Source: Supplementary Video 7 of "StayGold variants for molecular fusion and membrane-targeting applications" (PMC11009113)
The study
The authors engineer monomeric and tandem-dimer versions of the green fluorescent protein StayGold and test them as tags for proteins and membranes in long live-cell imaging.

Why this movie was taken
It is part of the tests of the monomer mStayGold as a label for filamentous actin (F-actin). Two live COS-7 cell samples are shown side by side, with no drug. Left: F-tractin=mStayGold. Right: mStayGold(c4)=UtrCH, the actin-binding calponin homology domain of utrophin. Both probes bind F-actin; brighter grey means more probe. F-actin structures the paper names in cells are stress fibres, filopodia, lamellipodia and the cortical network under the plasma membrane. Each frame is a single confocal slice nearest the cell bottom, taken by spinning-disk super-resolution microscopy (×100 objective) and deconvolved. Acquisition was continuous at 3.18 frames per second for 5.24 min; the printed clock (min:s) runs from 00:00 to 05:14. About half of the file's frames are duplicates. No scale bar is visible in the frames supplied.

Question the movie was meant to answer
How do the different F-actin structures near the cell bottom behave over about five minutes, and can they be followed continuously with each probe?

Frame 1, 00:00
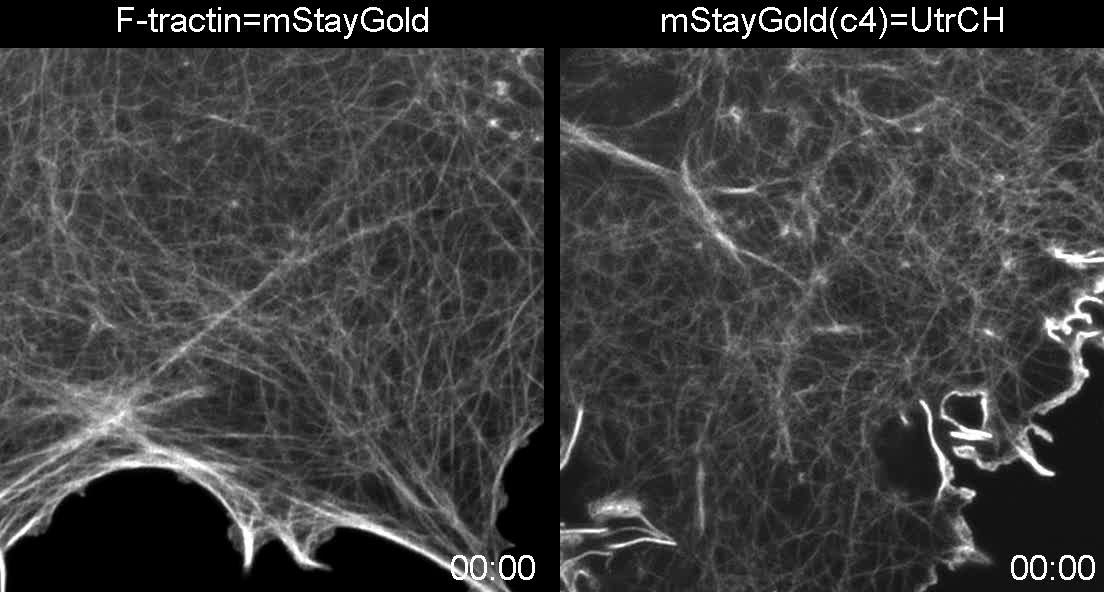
Actin filaments in these COS-7 cells form a thin cortical network under the ventral membrane. Elsewhere they are bundled into stress fibres, or built into protrusions at the edge. Known from other work, filaments grow at barbed ends and are disassembled by cofilin, Arp2/3 branches them in lamellipodia, formins and fascin support filopodia, and myosin II tenses bundles. F-tractin and UtrCH bind filaments reversibly, so brightness reports local F-actin density, and the movie asks whether each structure can be followed as it remodels over five minutes.

The F-tractin cell looks tensed: dense bundles line its concave free margin, as expected where contractile arcs hang between adhesions (not labelled here). Two bundled points, a straight spike and a hooked point, stand where the two arcs meet, with small frills that are probably lamellipodial. Bundles converge on a node just behind the margin, and a long, gently bent fibre runs from it into the finer mesh.

The UtrCH cell has a looser, almost randomly oriented cortical mesh with few thick bundles. Its F-actin is concentrated at a convoluted edge with finger-like and curled projections, probably filopodia and folded ruffles, though some could be retraction fibres. A closed actin-rich loop and a mesh-poor patch lie beside this edge; whether they are membrane folds, gaps or thin areas, one slice cannot tell. Motion remains to be seen.

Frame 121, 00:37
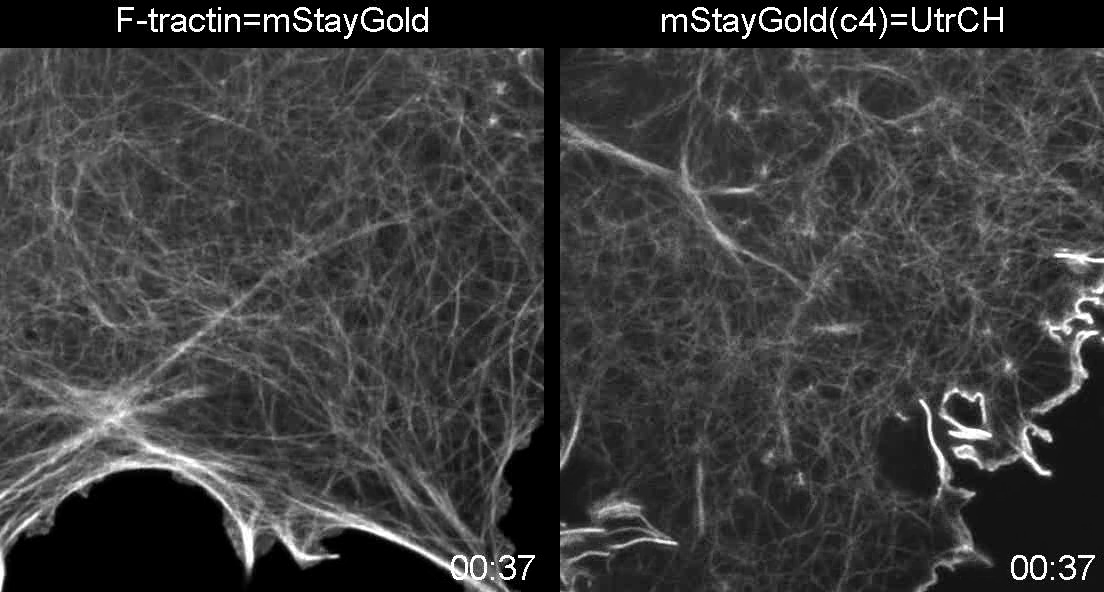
The cortical mesh turns over more slowly than the foci within it, and the thick bundles barely move. Over these 37 s the F-tractin cell's mesh loses about half of its pattern, while the UtrCH cell's loses only about a quarter. Assembly, severing and sliding could all contribute, and some filaments could leave the thin optical slice. Small star-like foci come and go faster, including one now brighter behind the UtrCH cell's edge. In HeLa cells such actin stars depend on Arp2/3 nucleation rather than myosin (PMC5316839), so local branched assembly is a reasonable guess here.

In the F-tractin cell, the marginal arcs and their node hold position, as expected of crosslinked bundles under balanced tension. The long fibre keeps its base and its gentle bend. At the margin, the free arm of the hooked point swings toward the neighbouring arc, and thin sheets beside both points widen slightly.

In the UtrCH cell, the forked bundle and most curled edge structures persist. The actin-rich loop buckles gradually, gaining a notch, which suggests a pliable membrane fold or rim. The mesh-poor patch keeps its outline, so it is not a passing fluctuation of the mesh.

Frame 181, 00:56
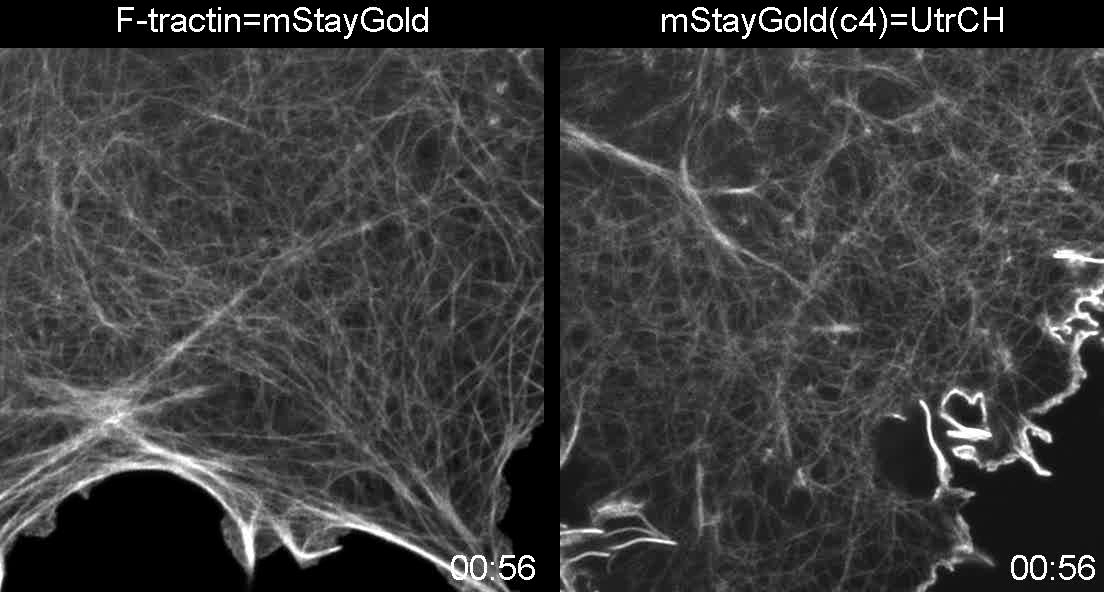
The F-tractin cell's long fibre slides sideways through the mesh, away from the free margin, between about 00:44 and 00:52. Its outer half moves by about two thirds of the fibre's own width and the part nearest the node by less than a third, so the fibre swings about its node end while keeping its gentle bend. The fine mesh on its far side does not move with it. A sudden change in pull or a released side attachment could do this, though neither is labelled. Its brightness also jumps up and down abruptly around this time, which a small focus shift explains better than filaments joining and leaving. Small frills beside the spike and the hooked point spread slightly, so the margin can still protrude locally, probably by branched actin assembly, next to stable arcs.

In the UtrCH cell, the star-like focus behind the edge fades into a diffuse patch, which supports its being a short-lived actin assembly. The forked bundle, curled edge and mesh-poor patch persist. The loop barely changes, so its earlier buckling has slowed or paused.

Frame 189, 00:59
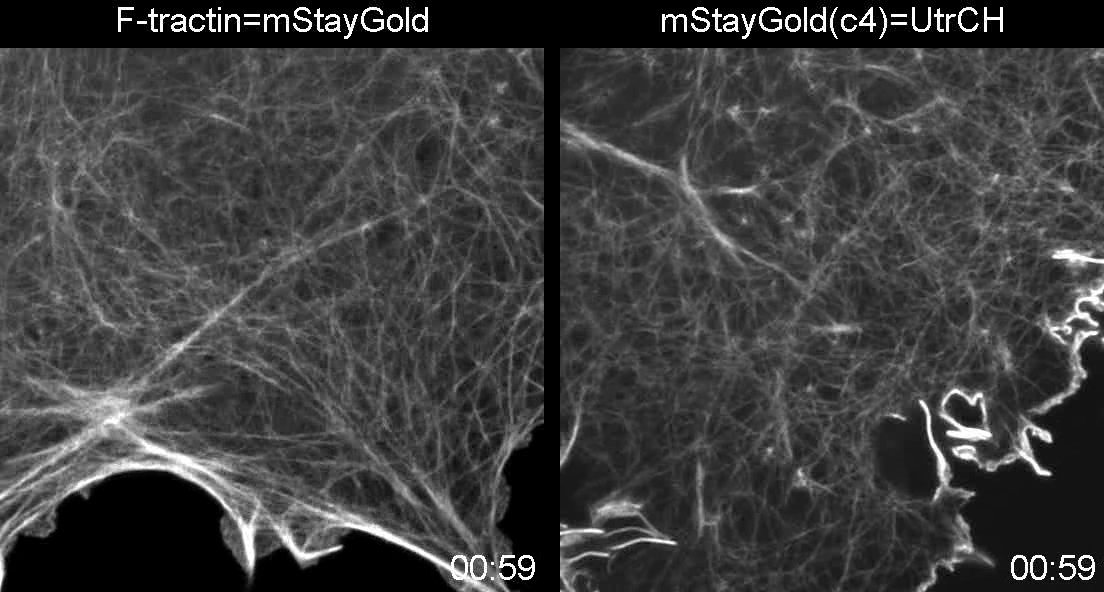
Neither cell reorganises its actin visibly over these 3 s. The interval is useful mainly as a check on the F-tractin cell's long fibre, whose outer part is crisp again and can be followed from the node well into the mesh. It blurred and dimmed, then recovered, along with neighbouring bundles and mesh, within a couple of seconds and without changing course. Rebuilding a bundle that fast is unlikely, so the fibre more probably shifted slightly relative to the thin optical slice.

The node, marginal arcs and small frills keep their shape, so the tensed margin looks stable on this timescale. In the UtrCH cell, the forked bundle, the actin-rich loop, the curled edge and the mesh-poor patch are all unchanged. Much of the fine mesh is also recognisable from one moment to the next, so its turnover takes longer than a few seconds, closer to the tens of seconds noted earlier.

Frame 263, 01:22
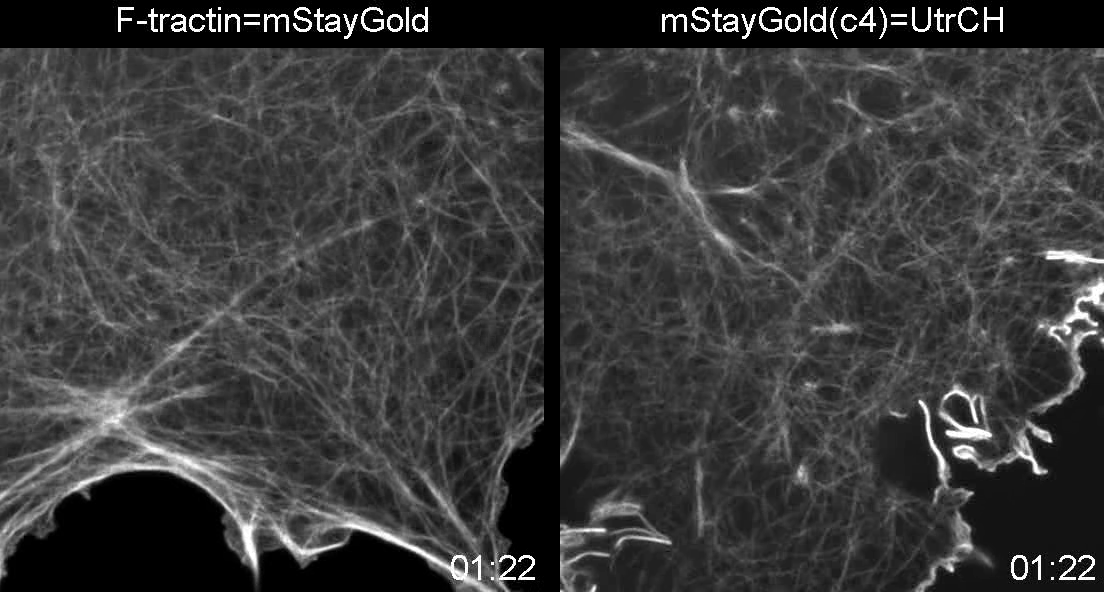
The F-tractin cell reshapes its margin while its long fibre keeps its course and its attachment to the node. A thin sheet, probably a small lamellipodial web, fills the pocket between the hooked point's arm and the neighbouring arc by about 01:11, and by 01:22 a thin strand closes the gap between the arm's free end and the arc. The straight spike beside it reaches farther out than before. The arcs themselves hardly move. The fibre dims by about a quarter to a third at about 01:11, but it does so abruptly, together with the node and arcs, and then stays level until a second abrupt dip at the end. Filament loss would be expected to build up gradually, so small focus shifts explain both steps better.

In the UtrCH cell, the actin-rich loop resumes buckling: its notch deepens into closely spaced, finger-like folds, which fits a flexible membrane fold better than a rigid bundle. The forked bundle and mesh-poor patch persist, though the fork's thin outer arm is fading. The fine mesh changes in part, and a star-like focus loses its arms, becoming compact.

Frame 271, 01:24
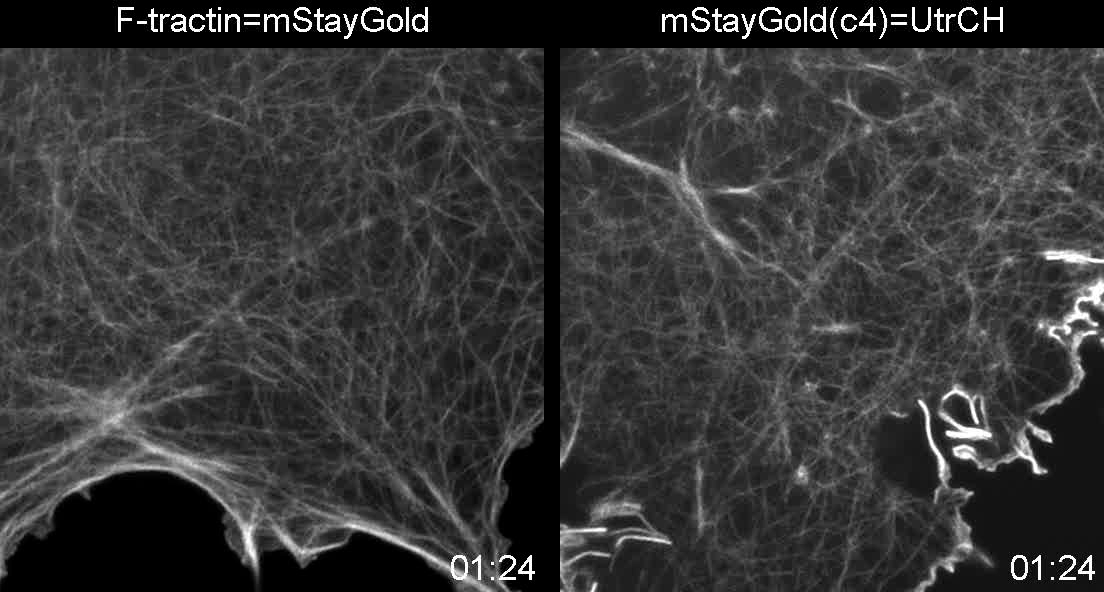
Neither cell clearly remodels its actin over these 2 s, and the F-tractin cell's long fibre is probably still intact. Its outer part fades until it is hard to separate from the mesh, while its base keeps its course into the node. The fading is uneven: the fibre dims, partly recovers, then dims again within about two seconds, and the node, marginal arcs and surrounding mesh soften with it. Filaments are unlikely to leave and rejoin a bundle that quickly, so a focus shift explains most of this change.

The arcs and the web at the hooked point keep their shape, so the margin shows no sign of losing tension. In the UtrCH cell, the forked bundle, folded loop, compact focus and mesh-poor patch all hold, so the loop's buckling is not measurable over 2 s.

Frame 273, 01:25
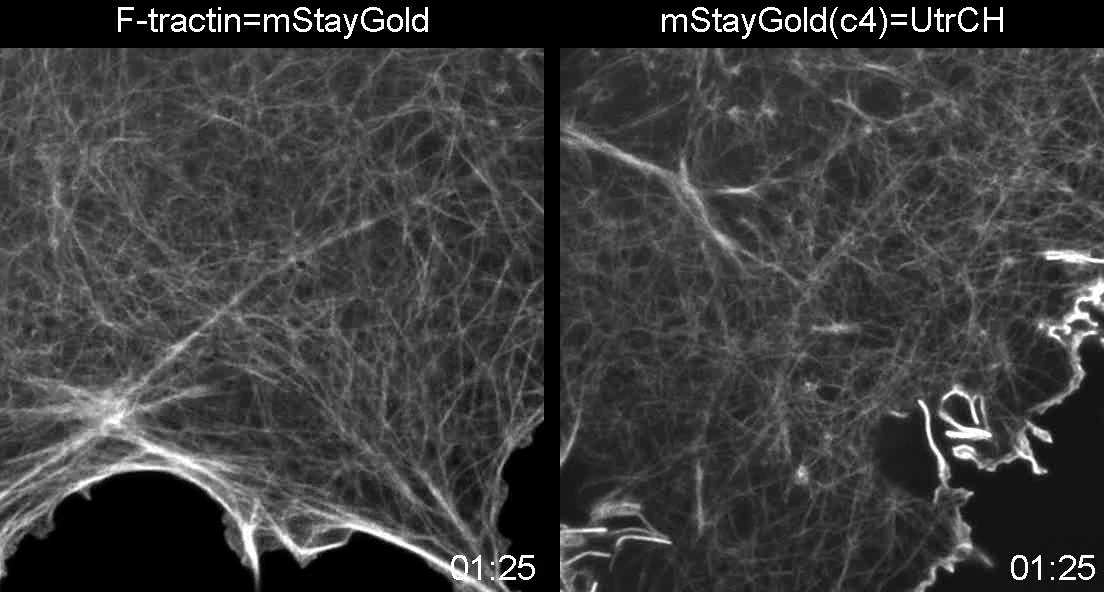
The F-tractin cell's long fibre is intact: within about a second it is again a continuous, gently bent bundle, traceable from the node well into the mesh along its earlier course. The node, the bundles meeting there and the surrounding fine filaments sharpen with it, while the marginal arcs and the web at the hooked point keep their shape. A bundle is very unlikely to be rebuilt this fast, so the ventral actin probably moved back into the thin optical slice. The fibre brightens proportionally more than the arcs or the mesh, which suggests that it is the structure most sensitive to small changes in height. Its bend argues against a simple cable pulled straight between two anchors, though neither tension nor adhesions are measured here.

In the UtrCH cell, the forked bundle, folded loop, compact focus and mesh-poor patch do not visibly change, as expected over so short an interval.

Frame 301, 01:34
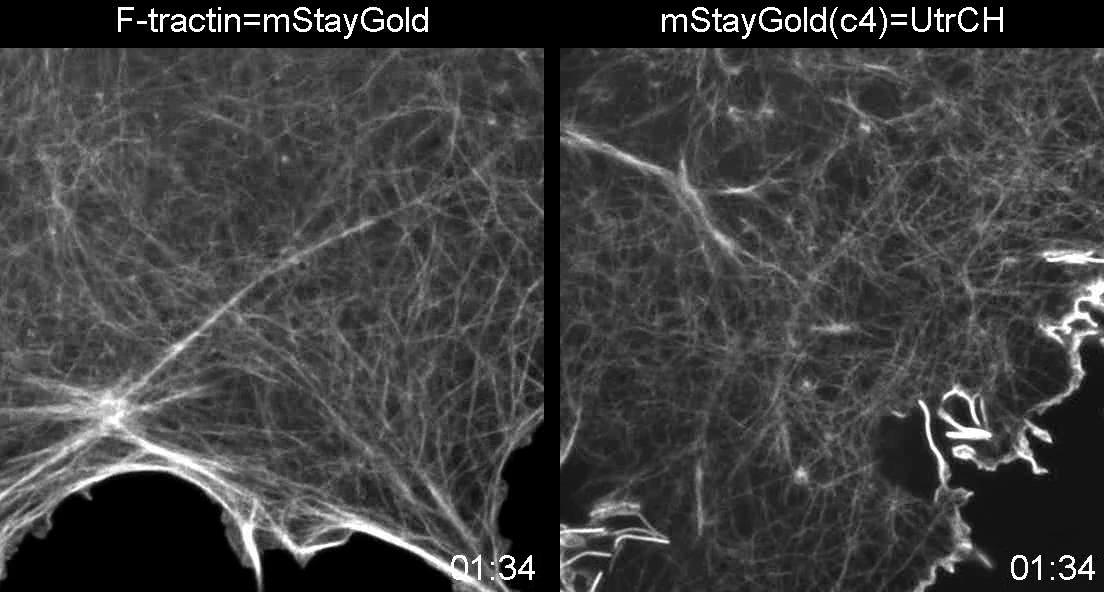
The F-tractin cell's long fibre persists as one gently bent bundle. From about 01:29 it looks brighter and more continuous, can be followed farther into the mesh, and stays that way to the end of the interval. The node brightens and looks more compact too, while the fine mesh on the fibre's far side from the margin becomes less distinct. Bundle tightening or local mesh disassembly could contribute. Because these changes appear together within a second or two, however, a small focus shift favouring the bundles is at least as likely. The fibre's bend is the one it had from the start, so the brightening does not come with any visible change in its shape. The marginal arcs and the web at the hooked point hold as well.

In the UtrCH cell, the short bundle beside the fork dims slightly and appears more branched, and fine filaments rearrange in part. The fork, folded loop, compact focus and mesh-poor patch persist.

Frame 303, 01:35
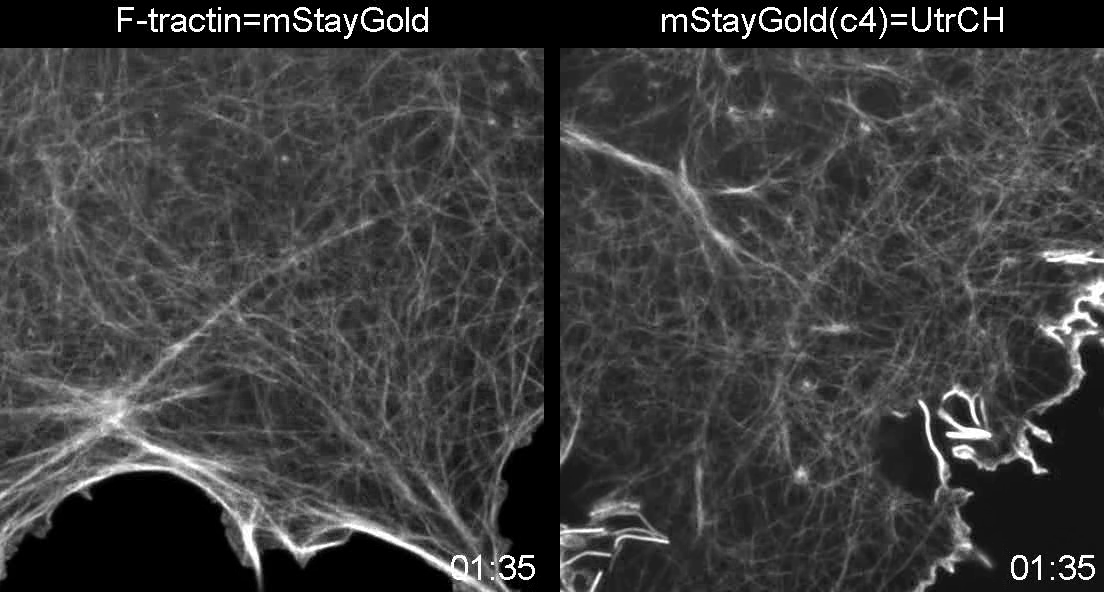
The F-tractin cell's long fibre and node probably lie at a slightly different height from the fine ventral mesh, because within about a second they dim and look looser while fine filaments around them, including on the fibre's far side, become easier to see. This largely reverses the pattern that began near 01:29, so the bundle tightening and local mesh disassembly I offered at 01:34 now look unlikely; a small focus shift explains both steps better than actin leaving and rejoining in seconds. The bundle probably sits just above the cortex, though one slice cannot show which is higher. The fibre keeps its gentle bend and its link to the node, so the bundle itself persists. The marginal arcs and the web at the hooked point hold their shape, with no sign of lost tension.

In the UtrCH cell, the fork, folded loop, compact focus and mesh-poor patch do not visibly change.

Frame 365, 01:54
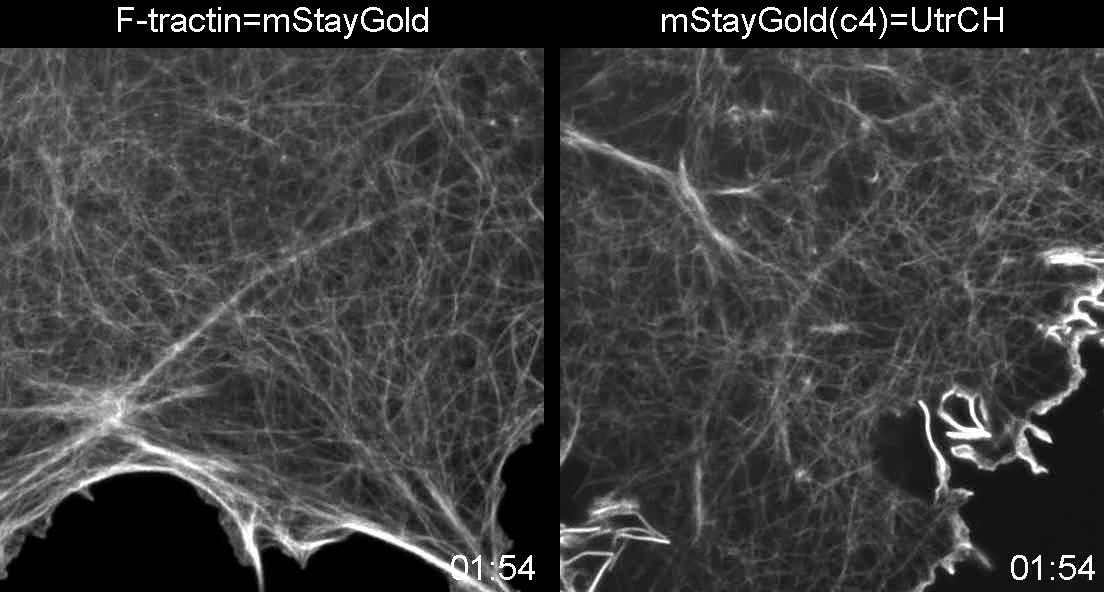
Over these 19 s the margins of both cells remodel gradually while their main bundles hold. In the F-tractin cell, the arm of the hooked point folds in against the neighbouring arc. The pocket between them narrows until arm and arc run together, leaving a short pointed tip at the bend, so an edge bundle is probably merging with the arc rather than the margin advancing. The sheet on the large arc's side of the spike hardly changes. The long fibre keeps its link to the node and its gentle bend through changes in sharpness, so the bend is a lasting shape of the bundle rather than a focus effect.

In the UtrCH cell, the folded loop continues to deform as its inner fingers rearrange, while the small oval beneath it stays closed. A nearby forked projection gains a thin web at its base, consistent with membrane spreading between two bundles. The compact focus loses its bright core by the end, and a small hook-shaped actin structure appears deeper in the mesh; its identity is unclear. The forked bundle and mesh-poor patch persist while fine filaments around them partly reorganise.

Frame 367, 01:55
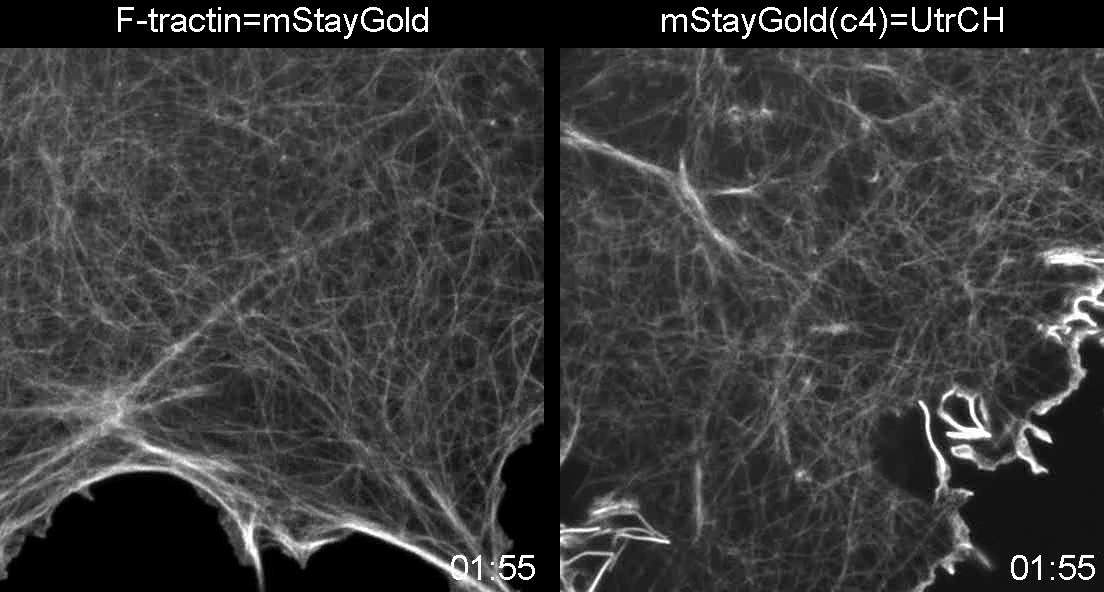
Neither cell visibly reorganises its actin over this second; the F-tractin cell's long fibre has probably just shifted slightly out of the optical slice again. It dims and looks looser while keeping its course and gentle bend. Its outer part almost merges with the mesh, but its base can still be followed into the node, which softens too. Fine filaments alongside it stay visible or become clearer, so this is the pattern seen at 01:35, and too fast for a bundle to come apart.

The marginal arcs and the web at the hooked point hardly change, perhaps because the cell is thin at its edge and the arcs stay within the slice. The greater loss of the outer fibre could mean that it tilts away from the ventral cortex, though a thinner bundle would also vanish first.

In the UtrCH cell, the forked bundle, folded loop, hook-shaped structure and mesh-poor patch all persist, so the loop's slower deformation does not register here.

